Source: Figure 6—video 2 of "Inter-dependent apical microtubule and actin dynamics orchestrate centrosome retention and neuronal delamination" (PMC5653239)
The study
The authors film single cells in cultured transverse slices of chick embryo spinal cord and use drugs and other treatments to test what microtubules and actin do when newborn neurons detach from the ventricular (apical) surface.

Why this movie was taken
It is the drug-treated half of a pair; the partner movie uses DMSO vehicle. Medium containing taxol (10 µM), which stabilises microtubules, was added at the start of imaging. Cells were electroporated with Neurog2 to promote neuronal differentiation; the construct also labels the nucleus green. EMTB-GFP (green) marks microtubules and mKate2-GPI (red) marks cell membrane. Frames are maximum projections of deconvolved wide-field stacks, taken every 10 min; the printed clock runs from 0 to 360 min. Left: wide merged view. Middle and right: apparently enlargements of the process tip, merged and green only. No scale bar is visible in the frames supplied.

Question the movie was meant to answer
With taxol present, how does the microtubule signal near the apical end of the cell process behave over time, and what does the process do?

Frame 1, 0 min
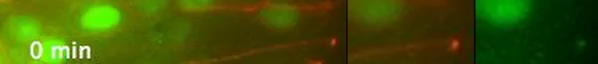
A newborn spinal neuron still spans the neuroepithelium, holding a thin apical process toward the ventricle while its cell body presumably lies basally. The mKate2-GPI membrane signal traces this process to a bright tip, probably the apical endfoot, where membrane is concentrated. EMTB-GFP adds only a small, faint focus at the tip, so some microtubules are probably gathered there. The large ovals are nuclei marked by the Neurog2 construct, not microtubule arrays, and I cannot assign one to this process with confidence.

In this tissue, earlier work shows that N-cadherin-based adherens junctions and a subapical actomyosin cable anchor the endfoot, and that microtubules from the centrosome form a wheel aligned with them (PMC7892903). During delamination actomyosin constricts the process and it sheds its tip with most of the ciliary membrane, though a small part is usually kept (PMC7252506); the centrosome is also kept and the process withdraws. Microtubules could hold the junctions, organise this constriction or let the centrosome pass.

Taxol binds polymerised tubulin and suppresses its disassembly, so the experiment asks whether delamination needs microtubules to turn over. At the start of treatment the process is continuous to its tip, with no visible neck or detached fragment. This is the baseline, and no drug effect can be read from it yet.

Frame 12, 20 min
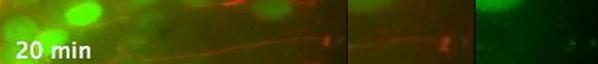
The process holds on to its apical end through the first 20 min in taxol: the mKate2-GPI membrane still runs unbroken into the tip, with no neck and no shed fragment. The tip has moved slightly basalward, but nearby nuclei shift the same way, mostly in the first 10 min, so much of this is probably slice movement rather than withdrawal.

At the tip, EMTB-GFP shows a compact focus with small specks just basal to it at 10 min, then fades again by 20 min. Microtubules there therefore show no sustained build-up, though focus could contribute to the flicker. The membrane endfoot becomes less compact by 20 min, perhaps remodelling while still attached. A second faint focus beyond the tip was probably brought into view by the drift; it could belong to a neighbouring cell, and nothing shows it separating from this process. Any stabilising effect of taxol on these microtubules cannot yet be read.

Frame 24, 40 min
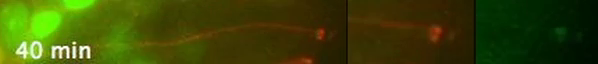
The neuron still holds its apical process in taxol at 40 min: the mKate2-GPI membrane runs unbroken into the endfoot, with no neck or shed fragment. The tip again moves slightly basalward, but neighbouring nuclei shift a similar way, so this is probably still mostly slice drift. The shaft moves sideways more than its tip, and a nearly straight process becomes arched. This would fit an apical end that is still tethered while the surrounding tissue moves, or a shaft with some slack; active bending cannot be excluded.

The endfoot is compact again, so its looser shape at 20 min was probably temporary remodelling or focus. EMTB-GFP in it goes from small specks to a broader, slightly stronger patch by 40 min. That could be microtubules beginning to gather under taxol, but one faint time point does not establish a trend. The second focus keeps nearly constant spacing from the tip, which argues against ongoing separation.

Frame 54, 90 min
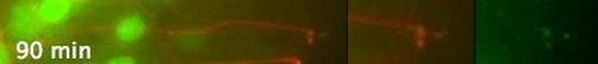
The neuron still keeps its apical attachment at 90 min in taxol, but its endfoot is changing shape. The mKate2-GPI membrane goes from a compact knob to an open, ring-like form at 60 min, then from 70 min to a narrow bar across the process axis, with two foci by 80–90 min. The bar could be the same ring of apical cortex turned edge-on, or an endfoot remodelling at its junctions; no neck or shed tip appears.

EMTB-GFP condenses into a bright spot at 50–60 min, nearly vanishes at 70 min, then returns as a few weak specks. This does not yet support the gradual gathering suggested at 40 min; microtubule rearrangement and focus could both contribute.

The tip moves slightly basalward while two nearby nuclei move apically by a similar distance, so a uniform drift of the slice no longer explains it. A neighbouring process tip moves basalward too, favouring movement of the shared apical surface over this cell's own withdrawal. Apical surface and nuclei therefore draw closer together, and the increasingly kinked shaft would fit that shortening. The focus beyond the tip gains an apical membrane spur without clearly separating.

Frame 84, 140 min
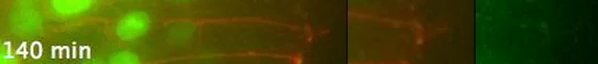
The neuron stays attached at its apical end, and the basalward movement of its tip has stopped: between 90 and 140 min the endfoot holds its position, as does the neighbouring process tip. The mKate2-GPI membrane still joins the shaft to a bar-shaped endfoot, with no clear neck or shed fragment. The kinked shaft straightens by 100–110 min and is gently arched again by 140 min, so the kink was reversible slack or local tissue strain, not progressive buckling.

EMTB-GFP brightens at 100 min in both the endfoot and the focus beyond it, suggesting that focus contributes. The endfoot spot then persists through 130 min, where the shaft meets the bar, while the outer focus dims. Microtubules probably gather there, perhaps around a centrosome, but the signal almost disappears at 140 min, so stable accumulation under taxol is still not shown.

One bright nucleus moves apically while its neighbours barely shift, so nuclei can still translocate in this slice.

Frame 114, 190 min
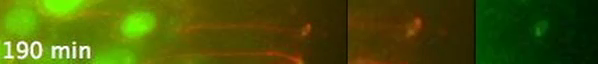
Microtubules are probably now gathering in the apical endfoot, which is also becoming more compact. EMTB-GFP spreads across the endfoot at 150 min, weakens to a faint streak by 170 min, then condenses at 180 min into a focus on its basal side that becomes a brighter patch by 190 min. Taxol stabilisation could favour this, but earlier foci faded, so persistence is still unproven. A centrosome with its microtubules is another possible source.

The mKate2-GPI membrane contracts from a bar into a small, oblique knob, with hardly any basalward movement. The shaft beside it becomes very faint, so thinning before abscission is possible, but lost focus would look the same and no separation is visible.

The structure beyond the endfoot fades in stages. The membrane bridge seen at 140 min is not visible at 150–160 min, but a faint strand returns at 170 min. Its EMTB-GFP is lost after 160 min, while a dim membrane remnant stays near the same place at 180–190 min. A membrane spur carrying microtubules on the ventricular side could be a primary cilium being dismantled or shed, or a neighbouring structure leaving focus; shedding is therefore unproven.

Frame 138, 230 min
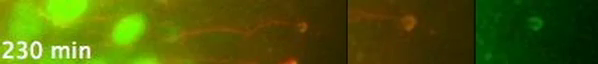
Microtubules now persist in the apical endfoot and change from a compact focus to a ring. EMTB-GFP stays visible there at every time point from 180 min. It is diffuse at 200 min, condenses at 210 min and peaks at 220 min as a bright spot on the basal side, where the shaft enters. By 230 min it outlines a small, incomplete ring. Untreated chick neuroepithelial cells carry a wheel of centrosome-nucleated microtubules along the apical actin cable and junctions (PMC7892903), so the ring may be that normal array seen more face-on rather than a product of taxol. The spot could be microtubules around a centrosome or a condensed part of the wheel, and focus could still explain part of the swings in brightness.

The mKate2-GPI membrane forms a similar ring at 220–230 min, so the endfoot persists rather than pinching off. At 230 min it is about a third narrower than the bar of 100–160 min, which fits partial apical constriction, although rotation could contribute. The shaft is again traceable up to it, so its faintness at 190 min was probably lost focus rather than thinning before abscission. The tip shifts only slightly basalward, as does the neighbouring tip, and the shaft kinks again at 230 min, which fits tissue movement better than withdrawal.

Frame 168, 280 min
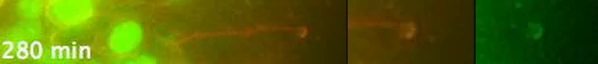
The neuron keeps microtubules in its apical endfoot throughout this interval and still does not withdraw. EMTB-GFP is present at every time point, but its arrangement keeps changing: the ring gives way to a bright spot at 240 min, a filled patch at 250 min, a faint ring at 260 min, a clearer one at 270 min and an uneven patch by 280 min. Taxol could favour this persistence by slowing disassembly, but there is no steady gain in signal, and focus probably explains some of the variation. The 240 min spot lies away from the shaft entry, so the bright focus is not fixed at that entry; it may move around the ring, or different parts of the ring may brighten in turn.

The mKate2-GPI membrane also changes from a ring to a comma shape and back to a small knob, but its width stays nearly constant. The endfoot is thus probably turning or remodelling while still attached, and constriction is not advancing toward closure. The kinked shaft straightens by about 260 min while the tip hardly moves, which fits slack or local tissue strain. No neck or shed fragment is visible.

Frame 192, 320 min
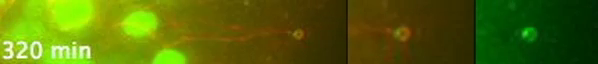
The neuron's apical microtubules condense again, this time where the shaft enters the endfoot. EMTB-GFP goes from a broken ring of specks at 290 min to a basal-side focus at 300 min. At 310 min a thin streak runs from the focus into the shaft, and by 320 min a bright spot sits on a nearly closed ring, the largest endfoot signal of the movie so far. The ring fits cortical microtubules. The spot and streak could be microtubules converging near a centrosome, or a condensed bundle at the mouth of the shaft; without a centrosome marker the two look alike. The EMTB-GFP background in the surrounding tissue has nearly doubled since 40 min, so rising reporter level probably adds to the gain, and focus may add to its suddenness.

The mKate2-GPI membrane weakens between a small shaft bead and the endfoot at 290–300 min, resembling a neck, but visibly bridges them at 310 min, so abscission is not shown. The endfoot ring is no smaller at 320 min than at 280 min, so it has not closed further. The tip shifts only slightly basalward while two nearby nuclei move apically, so drift with those nuclei cannot explain it, but withdrawal remains minimal.

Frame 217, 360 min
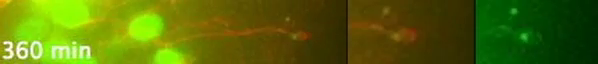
The neuron ends six hours in taxol with its apical endfoot still attached and microtubules still gathered there. EMTB-GFP tightens into a bright basal-side spot at 330 min. At 340 min the spot sits at the edge of a fainter ring, then the signal breaks into an uneven patch and refocuses by 360 min, with a faint streak along the shaft. A spot distinct from the ring fits microtubules around a centrosome, or a condensed array, plus cortical polymer; no centrosome marker decides.

The link between shaft and endfoot dims at 330–340 min but is clear again at 350–360 min, when the endfoot lengthens along the process axis into two lobes with the EMTB-GFP focus in the basal one. That resembles the arrangement before abscission, yet no tip is shed. The slight apical shift of the tip comes partly from this lengthening. A separate membrane- and EMTB-positive particle brightens beside the shaft at 340 and 360 min; it is not joined to the endfoot and may belong to a neighbour.

In the DMSO partner movie, EMTB-GFP also condenses at the tip, at about 150–180 min, but then fades as the process withdraws, leaving a small membrane remnant visible at 210–240 min. Gathering is therefore not peculiar to taxol; what differs here is that the signal outlasts it and no withdrawal follows. This fits taxol blocking a late step, but these are single cells.

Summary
A newborn spinal neuron keeps an apical process to the ventricle until it dismantles its attachment. In earlier work, actomyosin constriction sheds the process tip while the centrosome is retained. Here microtubules were stabilised with taxol from time zero. The mKate2-GPI membrane traces one process to its endfoot, with no convincing neck or shed tip over 360 min. Its tip moved basalward mainly in the first 90 min, together with a neighbouring tip, so probably with the apical tissue; nuclei shifted the same way until 40 min and then apically. The endfoot narrowed by about a third between 160 and 230 min and then stopped narrowing. EMTB-GFP was intermittent until about 140 min, when it almost disappeared. It became persistent from about 180 min, alternating between a spot, patch and ring, and was strongest at 320–350 min. By 360 min a focus lay basal to most endfoot membrane. Microtubules therefore probably stayed gathered apically and kept rearranging while the neuron stayed attached.

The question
With taxol, apical microtubule signal goes from a faint focus (0 and 40 min) to a patch at 190 min, then persists but fluctuates as ring, patch or spot (230, 280, 320 min), ending in a bright focus at 360 min. The process remains joined to its endfoot; the faint shaft at 190 min and dim links at 290–300 and 330–340 min were not separation, since the connection was visible again later. In the DMSO partner movie, the tip signal brightens at about 150–180 min, fades, and the process withdraws by 250 min, leaving a membrane remnant on the way. Microtubule gathering thus also occurs without taxol, and the contrast lies in its persistence and the missing withdrawal. Two companion taxol movies, one with a membrane marker and one with a centrosome marker, also show processes still attached at their ends. This fits taxol arresting delamination after partial constriction, but the numbers are small. EMTB-GFP background about doubled from 40 to 360 min, so part of the late gain is probably reporter level, and focus may exaggerate single changes.

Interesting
1. EMTB-GFP forms a ring with a separate spot, clearest at 320 and 340 min. The ring fits the centrosome-nucleated microtubule wheel described along the apical actin cable in this tissue (PMC7892903), so it may be a normal array that fails to be dismantled. The spot may be a centrosome or a condensed part of the array: in a companion movie without taxol, the microtubule cluster lies beside the centrosome, which passes to its basal side before withdrawal. I am moderately confident of the pattern, less of the spot's identity. Centrosome, ZO-1 and actin markers would test it.

2. The shaft repeatedly kinks and straightens while its tip barely moves (kinked by 90 min, straighter by 100–110; kinked at 230, straighter by about 260). It may carry slack or bear tissue strain while tethered. The shape change is fairly certain, its cause is not. Laser cutting or myosin inhibition, with tracking of neighbours, would separate these.

3. A focus just beyond the endfoot, on the ventricular side, loses its EMTB-GFP after 160 min, shortly before endfoot signal becomes persistent, while dim membrane remains there to at least 200 min. It could be a primary cilium being dismantled, apical membrane, or a neighbour leaving focus; confidence is low. ARL13B labelling and sparse, complete z-stacks would decide.

